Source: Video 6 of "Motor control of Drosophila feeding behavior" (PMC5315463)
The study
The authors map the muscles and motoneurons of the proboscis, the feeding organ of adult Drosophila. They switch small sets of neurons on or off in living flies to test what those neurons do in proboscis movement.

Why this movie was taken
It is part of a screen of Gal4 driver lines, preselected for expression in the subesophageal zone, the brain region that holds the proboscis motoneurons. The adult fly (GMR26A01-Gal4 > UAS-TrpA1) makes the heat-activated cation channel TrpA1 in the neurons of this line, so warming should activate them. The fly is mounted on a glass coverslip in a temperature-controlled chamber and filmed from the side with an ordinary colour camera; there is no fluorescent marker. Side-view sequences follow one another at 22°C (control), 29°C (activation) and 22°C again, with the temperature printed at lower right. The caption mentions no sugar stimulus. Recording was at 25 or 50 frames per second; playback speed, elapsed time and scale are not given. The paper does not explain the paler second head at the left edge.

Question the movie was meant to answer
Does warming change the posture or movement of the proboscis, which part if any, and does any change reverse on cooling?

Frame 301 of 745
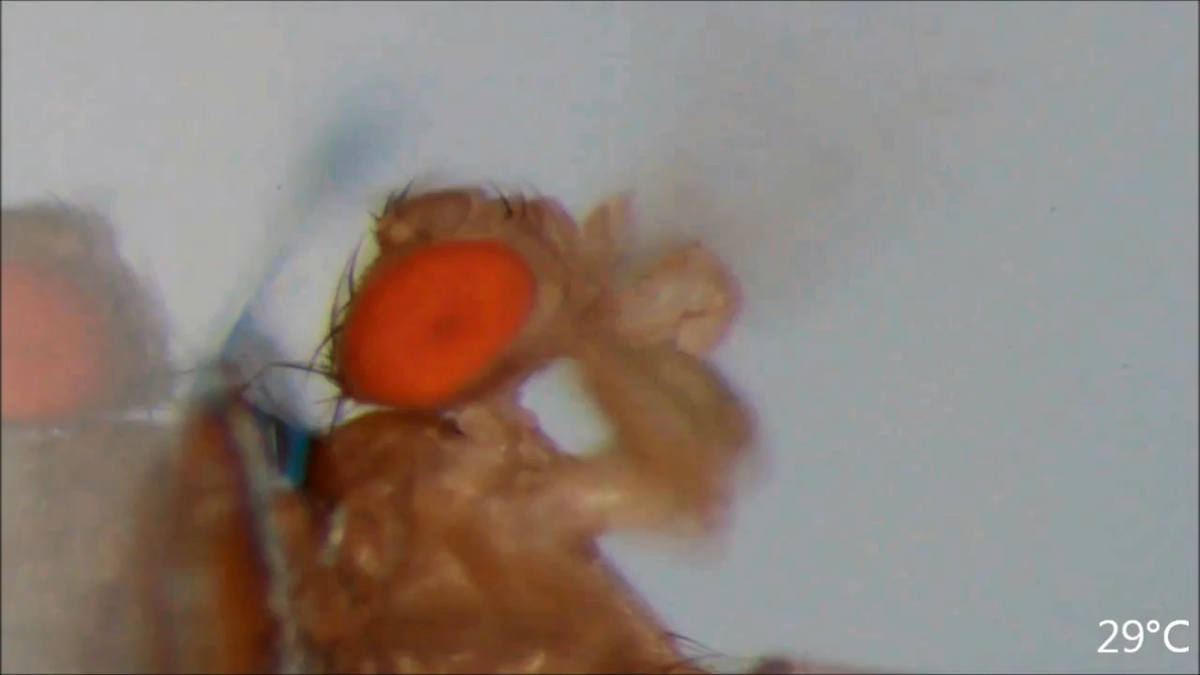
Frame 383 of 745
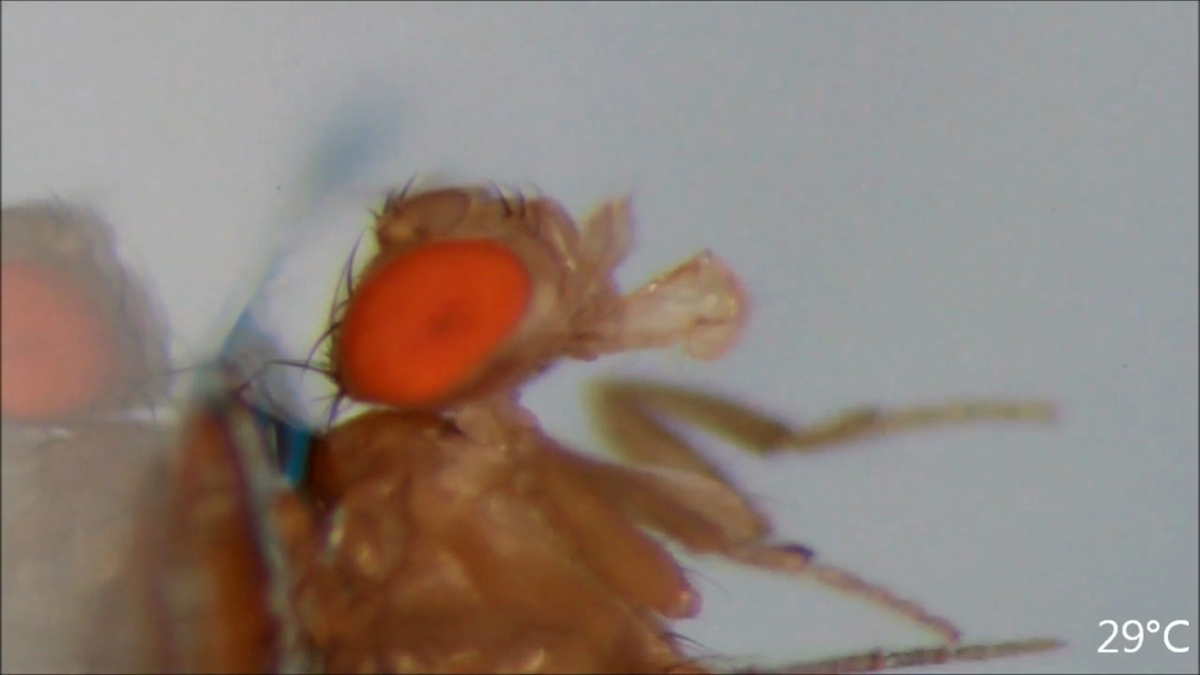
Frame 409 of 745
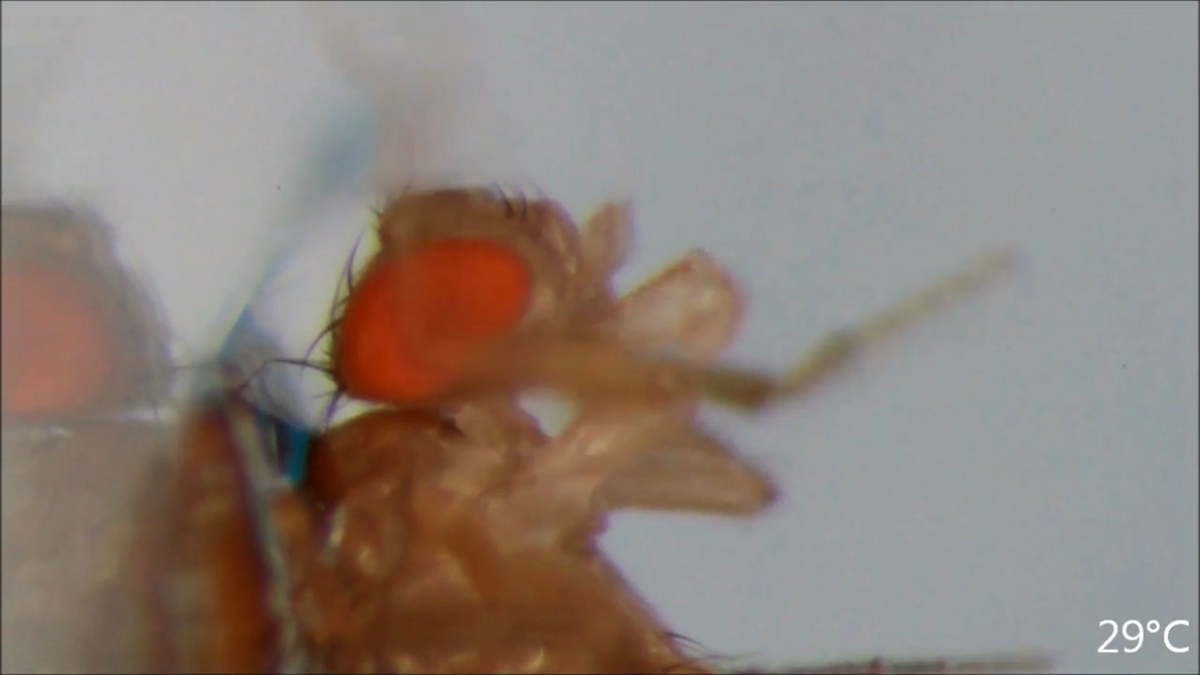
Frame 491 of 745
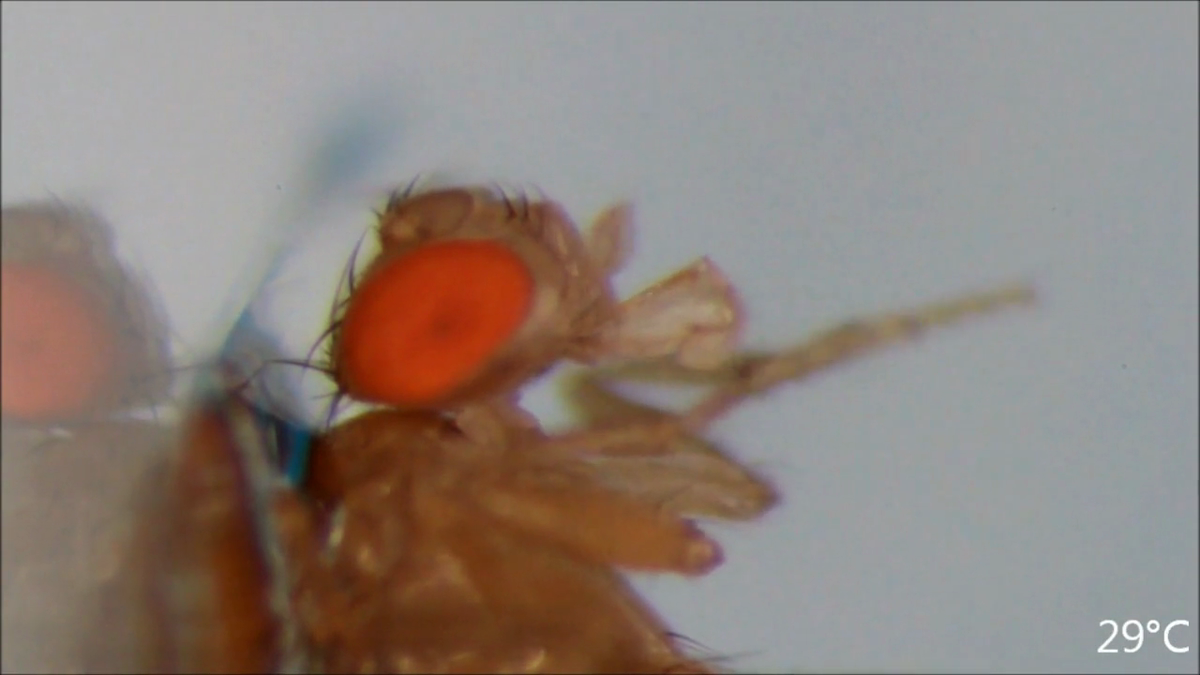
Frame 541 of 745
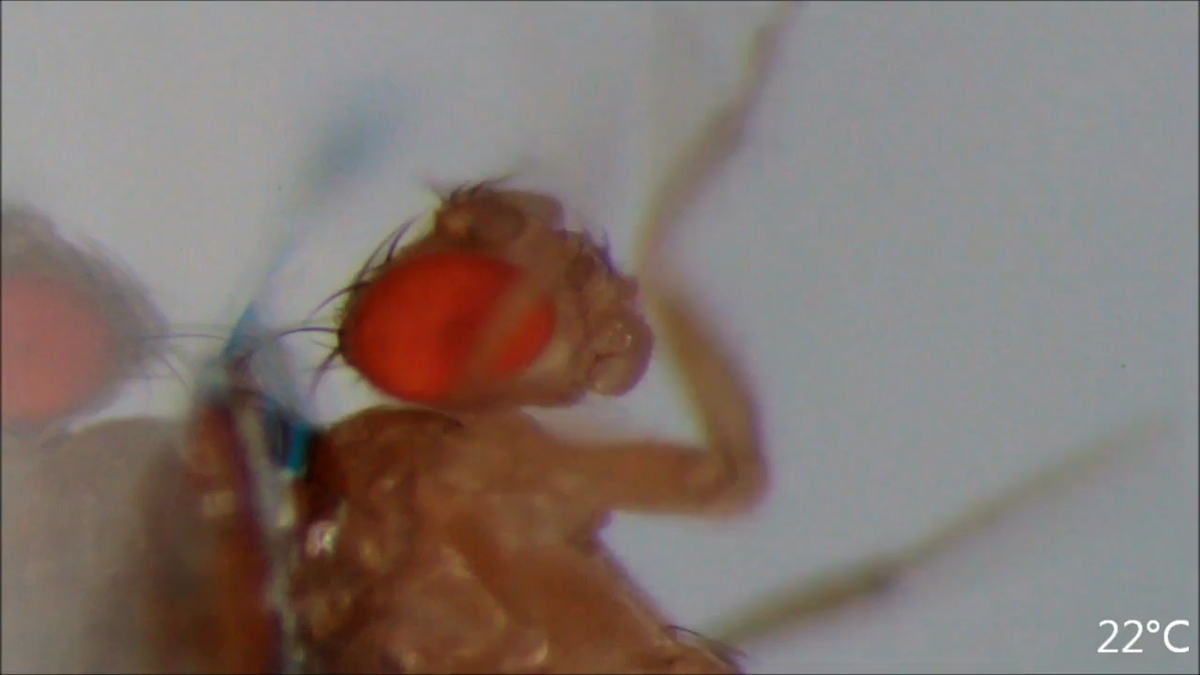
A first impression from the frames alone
One proboscis joint is held open without the rest of the feeding sequence. Seen: at 29°C the pale haustellum stands clear of the face in every sampled view. The palps stay near the face, no large rostrum bulges out, and the creased tip shows no clear labellar spreading. At 22°C before and after, the lobe is folded. Established: feeding extension normally combines rostrum, haustellum and labellar movements. Inference: the line gives tonic drive to a haustellum-extensor pathway, so this joint can be moved without obligatory recruitment of the others. Onset and folding fall at cuts, and this fly has no heated genetic control.

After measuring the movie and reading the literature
Heating unfolds one mouthpart joint in a fly
Warming this fly, which switches on a small set of its neurons, holds the outer segment of its feeding organ unfolded with little visible movement of the neighbouring parts; the source paper itself reports this, but a later study names a different motoneuron and muscle as the mover of that joint.

Two tests the strong reading needs cannot be run here: a frontal view for labellar spreading, and activation of a single identified motoneuron. The movie therefore shows a posture, not its cause.

The proboscis normally unfolds in order: rostrum lift, haustellum extension, labellar extension, labellar spreading; Video 1 shows this. In Video 6 the haustellum stands out in 120 of 120 kept hot frames by tip position. The tip is 189 px from the eye centre before heating, 304 and 296 px in mostly leg-free hot windows, and 181 px after. Aligned on the eye, the haustellum base at 29°C remains far short of where a GMR18B07 fly carries its lifted rostrum (by eye, three key frames). The palps do emerge, so a slight rostrum shift is possible.

The changes are cuts in Video 6, but Videos 7 and 9 film them with light. Both extend the haustellum, making 3 of 3 flies; both also carry the palps out, and Video 9 folds slowly. Other lines move other parts: GMR18B07 lifts the rostrum, GMR81B12 pushes out the labella. So haustellum extension repeats, while strict isolation of the joint does not.

The source paper reports it as 'a constant extension of the haustellum', citing this video and Fig 6A. Its counts are 38/53 heated flies against 0/24, 0/22 and 0/23 controls, 37/49 with Chrimson, and 24/25 failing when silenced. About a quarter of activated flies do not respond. Silencing the line leaves rostrum onset timing without a marked change but hastens later steps, so steps are separable without being independent.

The mechanism is unsettled. The authors infer MN2 and muscle 2-1. Restricting the line with cha-Gal80 leaves 0/24 TrpA1 and 4/67 Chrimson responders, which they blame on weak expression. VT020958, drawn with muscle 2-1, moves only the labella in the fly shown. McKellar and colleagues assign haustellum extension to mn4 and find mn2D a rostrum retractor. For MN2 stand the one-sided extensions with matching-side labelling; against mn4 stands GMR58H01, which labels MN4 yet retracts, though it also drives MN1.

'Tonic drive to a haustellum-extensor pathway' holds as worded for this line. That the other joints are not recruited at all is not established. That MN2 is the extensor is disputed in print. The finding is real, usually repeatable and already published; only the conflict between the two papers is of interest, and this movie cannot settle it.

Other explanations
(1) Heat alone: 0/24 wild type, 0/22 Gal4/+, 0/23 UAS/+ and red light works too; 1%. (2) Cuts or head pose: real, but the eye-aligned view keeps the difference and Videos 7 and 9 film the change; 1%. (3) Some rostrum movement accompanies it: palps appear, more so in Videos 7 and 9; against, base far short of the lifted rostrum in Video 3; 65% for at least a small movement. (4) mn4 or another motoneuron, reached through the line's other neurons or unseen labelling, is the direct mover: for; against, the unilateral flies, and GMR58H01, which labels MN4, retracts rather than extends, though it also labels the retractor MN1; 45%. (5) Feedback or mechanical coupling after muscle 2 contracts, a general caution of McKellar; 20%, overlaps with 4.

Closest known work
PMC5315463 (source, opened): same line, same movie, same conclusion, with heated controls and silencing. PMC7316511 (McKellar 2020, opened): same dissociation, haustellum-specific extension without rostrum movement, but on activating mn4; mn2D and mn2V retract the rostrum. A search for 'GMR26' there gave no hit, so this line seems not to be tested. Other hits were seen as openings only. Nothing in the movie is left as new; what is left is noticing that VT020958 in the source paper also fits poorly with MN2 as extensor.

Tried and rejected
Whole-segment tip percentiles rejected: legs merge with the mask. Haustellum axis angle: computed in a check but not printed or used; distal height truncated by the window. Heat alone, head pose and editing rejected as causes. My first version treated Video 9 as a plain repeat; closer frames show palps carried out and slow folding, so the 'rostrum and labella unmoved' probability was lowered from 50% to 35%, and MN2 from 35% to 30% after Fig 8-supp 1. Opening Video 8 failed.

